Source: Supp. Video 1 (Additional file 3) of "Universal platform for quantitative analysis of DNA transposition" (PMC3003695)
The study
The authors build a single-plasmid assay for DNA transposition in living Escherichia coli and test it with phage Mu and IS903. The plasmid carries an arabinose-inducible transposase gene and a reporter transposon with a promoterless, truncated lacZ. In Lac- cells, insertion into an expressed gene in the right orientation and reading frame allows β-galactosidase to be made, which turns X-gal blue. A blue microcolony (papilla) within a whitish colony is scored as one transposition event.

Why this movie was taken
To show the assay on growing colonies with two forms of the Mu transposase, MuA: wild type (label "Wild type", lower part) and MuA 63-663, lacking the N-terminal end (label "Del-N(63-663)", upper part). Strain not stated for the movie; probably DH5α. Medium: 0.0001% arabinose, extra X-gal for contrast. Plates spent 46.5 h at 25°C before stereomicroscope recording at about 22°C, stated as 1 h intervals for 144 h; the file has 120 frames, so exact frame times are unsure. No printed clock. Scale bar 5 mm.

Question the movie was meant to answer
When, where and in what number do blue papillae appear in colonies with each MuA form, if at all?

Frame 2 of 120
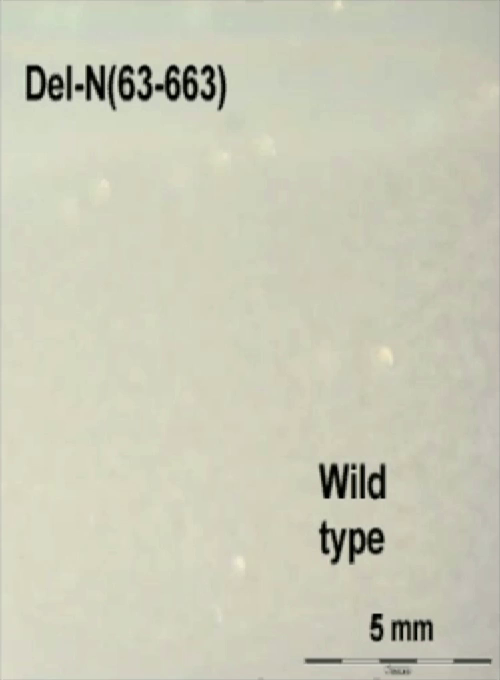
Each pale dot is an *Escherichia coli* colony, a clone of Lac- cells carrying both the MuA gene and the reporter transposon on one plasmid. Arabinose induces MuA, which in other work is known to assemble as a tetramer on paired Mu ends, nick the DNA there and join the ends to a target. The transposon's lacZ lacks a promoter and the start of its coding sequence, so a cell makes active β-galactosidase only if the transposon lands in frame within an expressed gene. That cell's descendants inherit the fusion and should form a blue papilla as they cleave X-gal.

The comparison probes MuA's N-terminal end, which in phage Mu binds the transpositional enhancer and helps assembly. MuA 63-663 lacks most of that region but keeps the end-binding and catalytic domains, so it could still transpose, with changed efficiency.

After nearly two days at 25°C, the colonies are still young, roughly half a millimetre across: a few in the Del-N area and two clear ones in the lower, wild-type part. All are whitish, with no blue papillae, so neither MuA form has yet yielded a detectable lacZ-expressing clone. Insertions could already exist in lineages too small, or with too little dye, to see.

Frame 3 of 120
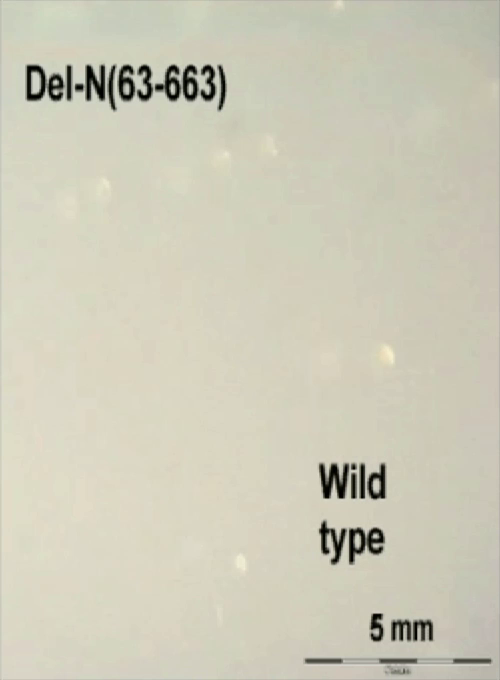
The colonies changed very little over this interval, probably about an hour. The same few clones sit in the Del-N area and the same two clear ones in the wild-type part, all still whitish. The lit edges of the isolated Del-N colony and of both wild-type colonies crept outward by only about 30 µm, close to the limit of what can be told from flicker in the image.

That fits the slow pace of *E. coli* at about 22°C. A colony widens mainly through division of the cells near its edge, so one hour adds only tens of micrometres. The lack of blue means that neither MuA form has yet produced a visible papilla, but it does not show that transposition is absent. A cell with an in-frame insertion would still have to make β-galactosidase, divide many times and build up enough indigo dye from X-gal, so any papilla should appear well after the insertion that founded it.

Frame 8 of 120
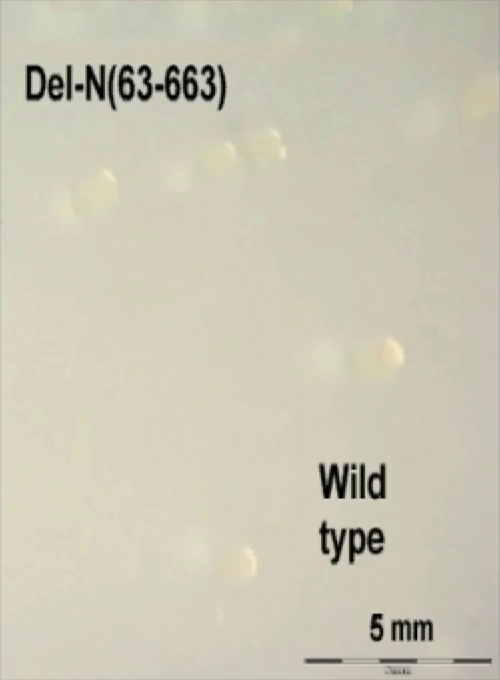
Both sets of clones are now clearly growing. Over roughly 5-6 hours the colonies have gone from small bright caps to broad, opaque mounds, about 1 mm across in the Del-N area and roughly 0.9 and 1.3 mm for the two wild-type colonies. Widening is steady, about 45-50 µm per hour at the wild-type edges, as expected if rim cells do most of the outward dividing. Part of the gain in width is probably thickening, which makes thin margins opaque enough to see. The faint patch beside each colony is probably its reflection in the plate, not another clone.

The isolated MuA 63-663 colony advances slightly more slowly, near 40 µm per hour. That is no obvious growth defect, and a few colonies, with more neighbours on the Del-N side, cannot settle whether a small one exists. Every colony is still whitish. The cells that could undergo transposition are multiplying, but no lacZ-expressing lineage has yet made a visible papilla. The warmer tint on the upper wild-type colony is not indigo and is probably a lighting effect.

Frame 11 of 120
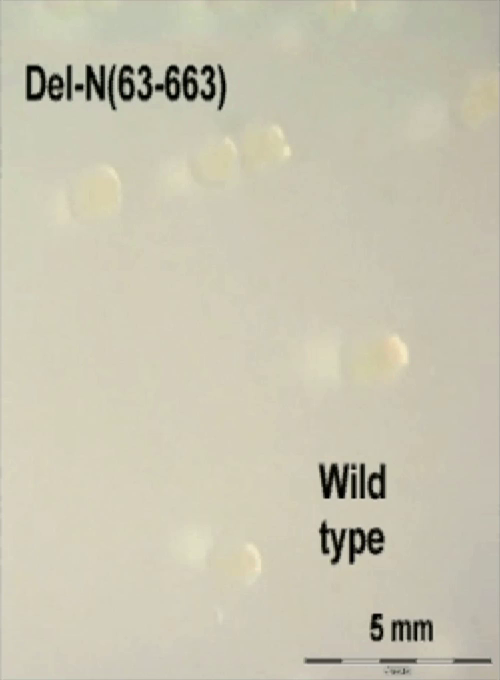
Both sets of colonies are still expanding, and every founding clone is adding many cells that could host a transposition event. Over roughly 3-4 hours, the Del-N colonies widened from about 1 mm to 1.3-1.4 mm, and the lower wild-type colony from about 1.0 to 1.3 mm. Their margins are now fuller and rounder, so part of this gain is probably thin rim growth thickening until it shows. The crisp edges advance about 35-40 µm per hour in wild type and slightly less in Del-N, fitting outward growth by a narrow rim band, while cells further in can still add height.

The two neighbouring Del-N colonies have nearly closed the gap between them. They probably now draw on the same nutrients, which may soon slow their facing edges, though no slowing is visible yet. The outer of the two already has a notch in its free margin, so its front has been uneven since it was about 1 mm wide.

All colonies remain whitish. With so many more cells and still no papilla, any in-frame insertion is either rare, recent, or in a lineage that has not yet made enough indigo to show.

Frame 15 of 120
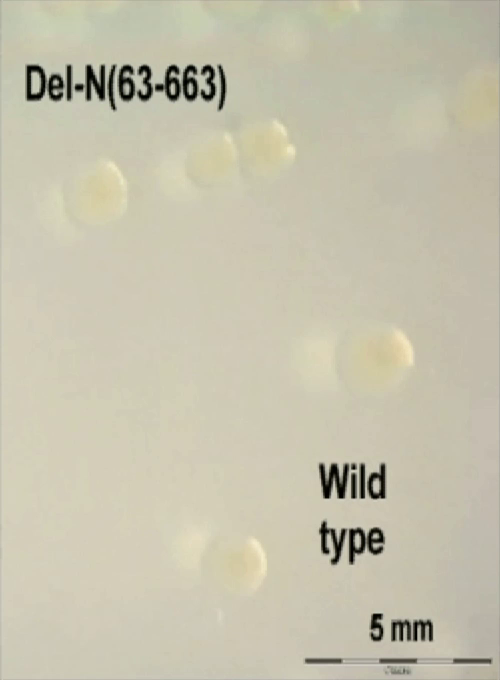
Both sets of clones keep expanding at about the same pace, so the number of cells in which MuA could act is still rising. Over roughly 4-5 hours, the isolated Del-N colony and the lower wild-type colony each widened from about 1.3 to 1.7 mm, and the upper wild-type colony reached about 2 mm. That is near 40 µm per hour at the edge, still consistent with division in a well-fed rim. Their centres now look denser, probably because older cells are stacking into a thicker mound where nutrients and oxygen run lower.

The two neighbouring Del-N colonies now meet, and each widened less along their shared axis than the isolated one did. Crowding and shared nutrients could explain this, though the difference is small and the margins are soft.

No colony shows a blue papilla. With either MuA form, any cells carrying an in-frame lacZ insertion remain too few, or have made too little indigo, to be seen.

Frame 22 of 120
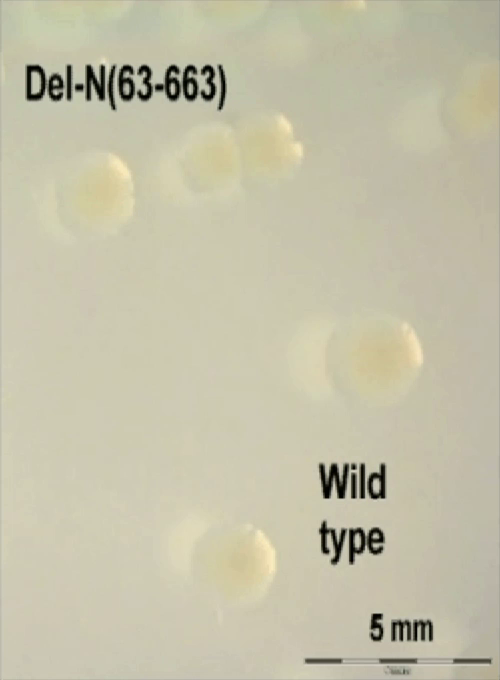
The colonies are still gaining cells, but their outward growth probably rests on a minority of cells at the rim. Over roughly 7-8 hours, the two wild-type colonies widened from about 1.7 to 2.2 mm and 2.0 to 2.6 mm, and the isolated Del-N colony from about 1.7 to 2.1 mm. Those areas rose only about 1.5-1.7-fold, although area misses cells that pile upward, and each core grew a little denser inside a paler, thinner margin. In other *E. coli* colonies, flat-lying rim cells drive spreading while upright interior cells add height until sugar and oxygen run short around them (PMC12106844).

The edge advances about 30-35 µm per hour in wild type and nearer 25-30 in Del-N. More neighbours sharing nutrients could explain the lag, so it need not reflect MuA 63-663. The touching Del-N clones remain separated by a seam, so each lineage keeps its own territory.

No discrete blue papilla is visible with either MuA form. A faint, diffuse cool cast on the cropped Del-N colonies could be lighting, so I would not score it as transposition.

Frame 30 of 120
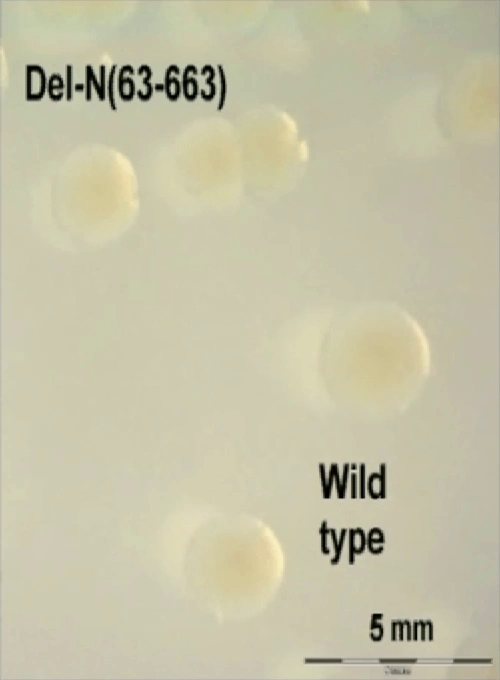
The colonies are still spreading, but more slowly. Over roughly 8-10 hours, the wild-type colonies widened from about 2.2 to 2.7 mm and 2.6 to 2.9 mm, and the isolated Del-N colony from about 2.0 to 2.3 mm. Edge advance is now near 20-25 µm per hour in wild type and about 15 in Del-N, down in both. Rim cells probably meet agar already drained of nutrients and loaded with waste. Since both slow together, the mutation need not be the cause.

The touching Del-N clones support local competition: their seam has not moved, while their outer edges have advanced. Cells at the contact probably have little food or free surface left.

No discrete papilla is visible with either MuA form. The faint cool cast on the crowded, cropped Del-N colonies persists, but stays diffuse, without the sharp focus expected of a lacZ-expressing clone. Slower spreading does not rule out transposition, as cells behind the rim may still make MuA.

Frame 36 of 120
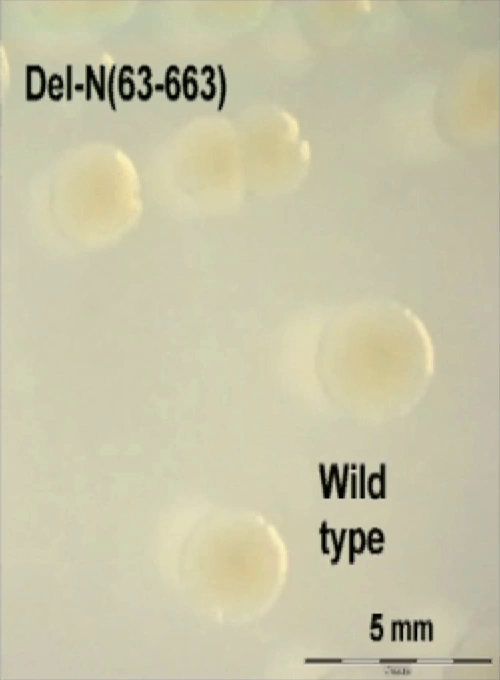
Both sets of colonies are still slowing, and Del-N slows more. Over roughly 6-7 hours, the two wild-type colonies each widened by about 0.15 mm, an edge advance near 15 µm per hour, while the isolated Del-N edge advanced at about 8. Both fit a rim running short of nutrients. The greater drop in Del-N may reflect more neighbours on that side, and it does not by itself show a cost of MuA 63-663.

The outer clone of the touching Del-N pair keeps its deep notch and lobes, which have been carried outward from a margin first notched when the colony was about 1 mm wide. So old a scar points to an early cause, such as uneven agar, debris or an irregular founding patch, rather than to fast lineages now breaking away. Weaker notches mark other margins, including the isolated Del-N and lower wild-type colonies, so they are not a sign of transposition.

A tiny darker point near the margin of the inner touching Del-N clone is worth following as a possible early papilla, but it is too faint to score. No distinct blue papilla is visible elsewhere.

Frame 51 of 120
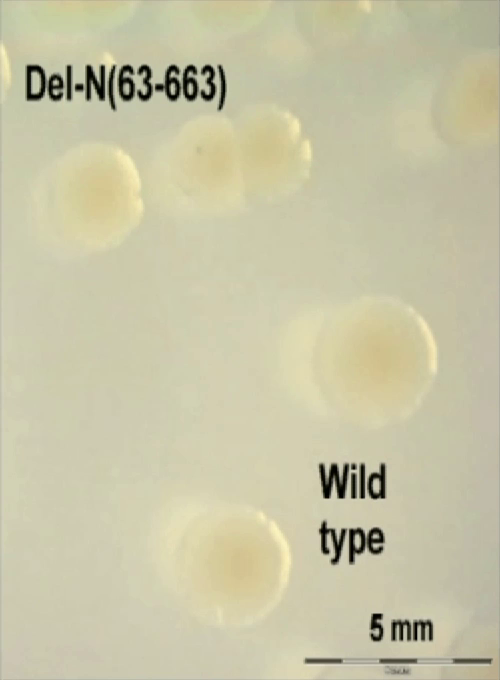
A lineage in one Del-N colony may now be making β-galactosidase. The inner clone of the touching pair has gained a sharp dark point, roughly 0.1-0.2 mm across, beside its dense core, where the colony was plain before. Its small, focal form fits a young papilla: descendants of one cell with an in-frame insertion, now holding enough indigo to show. If so, MuA 63-663 can still transpose, but the point looks dark rather than clearly blue, so it must persist and grow to count. It is not the marginal point noted earlier, which has stayed faint and has not enlarged.

Over roughly 15-18 hours, the wild-type colonies widened only from about 2.8 to 3.0 mm and 3.1 to 3.3 mm, and the isolated Del-N colony by about 0.1 mm or less. Rim growth has thus fallen to several µm per hour, probably through nutrient depletion, while the outer clone's lobes have become more distinct. Wild-type colonies show no papilla yet.

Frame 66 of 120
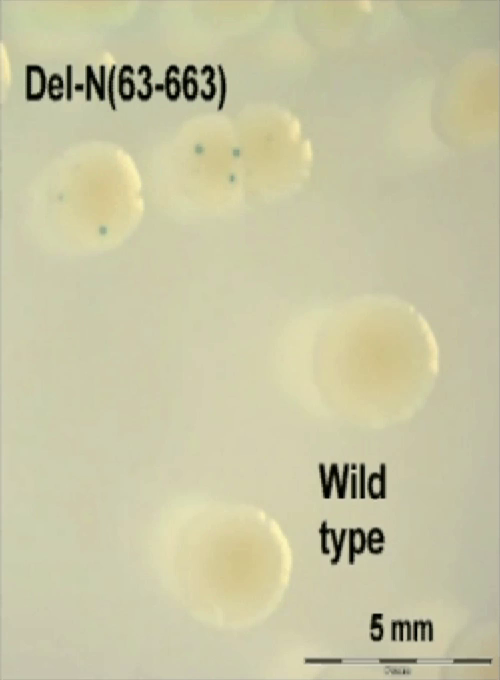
MuA 63-663 is now clearly producing transposition events: the suspected papilla in the inner touching Del-N clone has persisted, deepened and turned distinctly blue, as expected of a lineage accumulating indigo. Over roughly 15-18 hours, two more papillae emerged near its seam and one near the isolated colony's margin, first faint, then darkening in place to about 0.2 mm. A faint spot on the isolated colony's opposite side is probably a fifth; a fainter point in the outer clone remains unscored.

Separate positions and staggered appearance suggest independent insertions, though each must precede its visible papilla by an unknown lag. Colony edges barely moved, so the lacZ-expressing cells gain dye while their neighbours have nearly stopped spreading. If these plates carry lactose, as in later work with this assay (PMC3362531), only these cells can use it and so keep dividing.

Wild-type colonies remain plain despite being larger, so too few cells cannot easily explain the difference. The assay's reporter has no Mu enhancer for MuA's N-terminal subdomain to bind. That subdomain is thought to hinder MuA assembly on the Mu ends, and removing it was reported to raise activity (PMC3362531).

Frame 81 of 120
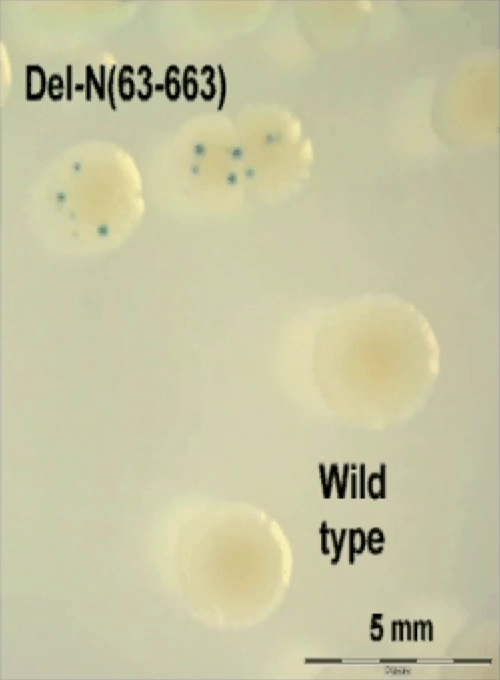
MuA 63-663 is still generating lacZ-expressing lineages although colony spreading has virtually stopped. Over roughly 15-18 hours, clear papillae rose from four to nine: three in the isolated Del-N colony, four in the inner touching clone and two in the outer. One of the outer pair is the point left unscored before. Two fainter spots in the isolated colony are probably newer papillae. Each darkens in place, and the oldest have reached nearly 0.3 mm, through indigo build-up and probably some continued division.

In the isolated colony they lie about 0.8-1.2 mm from the centre, on ground the rim crossed long ago. They are round spots, whereas an insertion expressed in an advancing rim cell would more likely have left an outward-widening sector. Most insertions therefore probably arose behind the front, in crowded, slow-growing cells.

Both wild-type colonies remain free of papillae, strengthening the contrast, though two colonies and a reporter limited to in-frame insertions cannot exclude rare transposition.

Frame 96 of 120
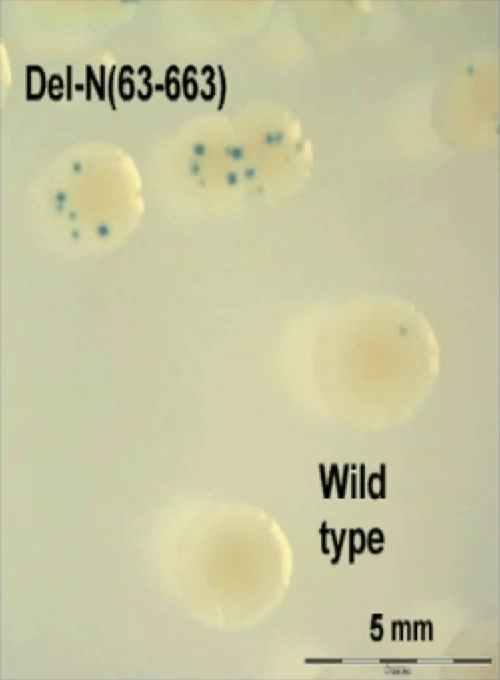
Wild-type MuA has now yielded its first visible lacZ-expressing lineage, so it too can transpose this reporter, only less productively. The papilla in the upper wild-type colony emerged a little before the middle of this interval of roughly 15-18 hours, then darkened in place. It appeared some 40-45 hours after the first Del-N papilla and lies about 1.1 mm from the centre, where the rim passed days earlier. That again points to insertion in crowded, slow-growing cells. The lower wild-type colony remains plain.

MuA 63-663 clones are still adding papillae: clear ones rose from nine to about thirteen across three colonies, with several faint spots beyond that. The cropped Del-N colony at the side now shows two clear papillae and a fainter third, and cropped colonies further back also carry some. Some new papillae sit right beside old ones, either as independent insertions or as displaced relatives of one founder.

One against about thirteen, in larger colonies, fits the truncated form being more active here, though altered protein level or stability could contribute.

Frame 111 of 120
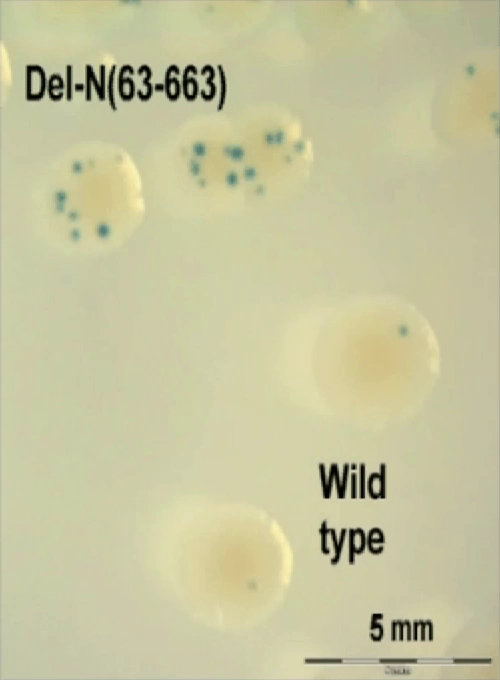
Wild-type MuA has now probably produced a lacZ-expressing lineage in its second colony as well. A faint spot emerged in the lower wild-type colony about a third of the way through this interval of roughly 15-18 hours and has stayed in place, about 0.7 mm from the centre and well behind the rim. Meanwhile, the first wild-type papilla turned a deeper blue. Both colonies hosting late events makes a single chance founder a less likely explanation for wild-type activity.

Among the MuA 63-663 clones, several faint spots matured, bringing clear papillae to about 17 in three colonies. New faint ones appeared in all three. The oldest papillae no longer darken at their centres but still widened slightly, from about 0.27 to 0.30 mm. Their cells are probably still dividing slowly at the papilla's edge, or dye is spreading outward, while younger lineages still build up indigo.

Colony edges did not move. Late papillae need not mean late insertions, because slow cells take longer to become visibly blue. At roughly one per colony against five or six, the truncated form still leads.

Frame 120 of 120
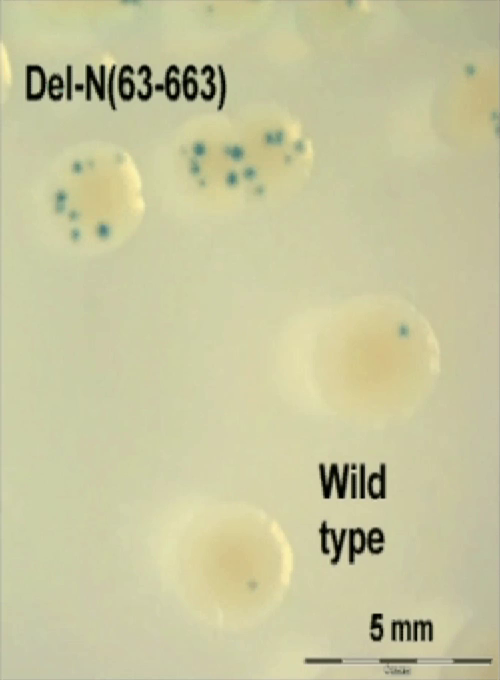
The lacZ-expressing lineages are now mostly holding or slowly deepening their indigo, and I see no clearly new papilla with either MuA form over roughly 9-11 hours. The youngest lineages change most: the lower wild-type colony's spot darkened in place by about a fifth and the upper one by about a tenth, whereas the oldest Del-N papillae have levelled off. The lower spot is still greyer than a mature papilla, as the first Del-N papilla was when young, so it remains a probable lineage. In the isolated Del-N colony, the faint spot near the margin has turned a little more distinctly blue.

Colony edges are static, so starved cells probably divide too little to turn fresh insertions into visible clones. The lull therefore need not mean that MuA has stopped acting, although arabinose or energy could also be running out.

The final tally is about 17 clear papillae, or about 22 with faint ones, in three MuA 63-663 colonies, against one strong and one weaker in two larger wild-type colonies. Here the truncated form gives earlier and more frequent papillae, but the movie cannot separate greater catalytic activity from easier assembly or higher protein level.

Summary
Each *E. coli* colony is a clone in which arabinose-induced MuA can move a truncated lacZ transposon. In-frame insertion into an expressed gene founds a β-galactosidase-producing lineage, which builds up indigo from X-gal. Times count from the start of recording and assume 1-1.2 h per frame; plates had already spent 46.5 h at 25°C.

Colonies first grew from about 0.5 mm to roughly 2.5-3.3 mm (frames 2-36, to about 35-42 h). Their edges slowed from about 40-50 µm per hour to 15 in wild type and 8 in Del-N, probably as nutrients ran down. Spreading had nearly stopped when the first MuA 63-663 papilla appeared (traceable near frame 48, 47-56 h; clearly blue by frame 66). Clear papillae then rose to nine by frame 81 (80-96 h) and about 17 by the end, in three clones. Wild-type MuA gave its first papilla around frame 87 (roughly 86-103 h) and a fainter one near frame 101 (100-120 h). No clearly new papilla appeared over the last 9-11 h.

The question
Both MuA forms gave papillae, but MuA 63-663 gave them earlier and in greater number. They appeared by frame 51 in Del-N and between frames 81 and 96 in wild type, some 40 h later, and always inside established colonies, behind the rim. The final count is about 17 clear ones (about 22 with faint ones) in three whole Del-N colonies (frame 120), with more in cropped neighbours, against one strong and one weaker in two larger wild-type colonies.

The movie clearly answers when and where papillae became visible (frames 51, 66, 81, 96, 111, 120), but only partly answers how many. Few colonies were filmed, close papillae may merge, and only in-frame insertions score. It does not show when insertions occurred or why the forms differ. Later work with this assay notes that its reporter lacks the Mu enhancer and suggests that MuA's N-terminal subdomain hinders assembly on the Mu ends (PMC3362531).

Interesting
1. Papillae appeared only once spreading had almost stopped. If the plates carry lactose, as in later work with this assay (PMC3362531), lacZ-positive cells alone could keep growing after other carbon ran out; in another transposon's assay, lactose makes late events visible this way (PMC6954556). Otherwise, depletion may relieve catabolite repression of the arabinose promoter, or the delay may be dye build-up. The timing is clear, the cause unknown. Plates with and without lactose, tagged MuA and timed sequencing of insertions could separate these.

2. Papillae in the isolated Del-N colony lie around its dense core, not in it. Core cells may lack oxygen, which indigo formation needs, or energy: the interior of other *E. coli* colonies becomes anoxic, starved and partly dead (PMC12106844). Thickness could also hide dye. I am moderately sure of the pattern, from few colonies. Sectioning, an oxygen-independent lacZ assay and mapping many colonies would test this.

3. Several Del-N papillae lie in close pairs, such as those in the outer touching clone (frame 120). They could be displaced siblings, repeat transposition in one lineage or chance neighbours. I am sure of the pairs but not of excess clustering. Picking both partners and sequencing their insertion sites would show whether they share a founder; spatial statistics would test chance.

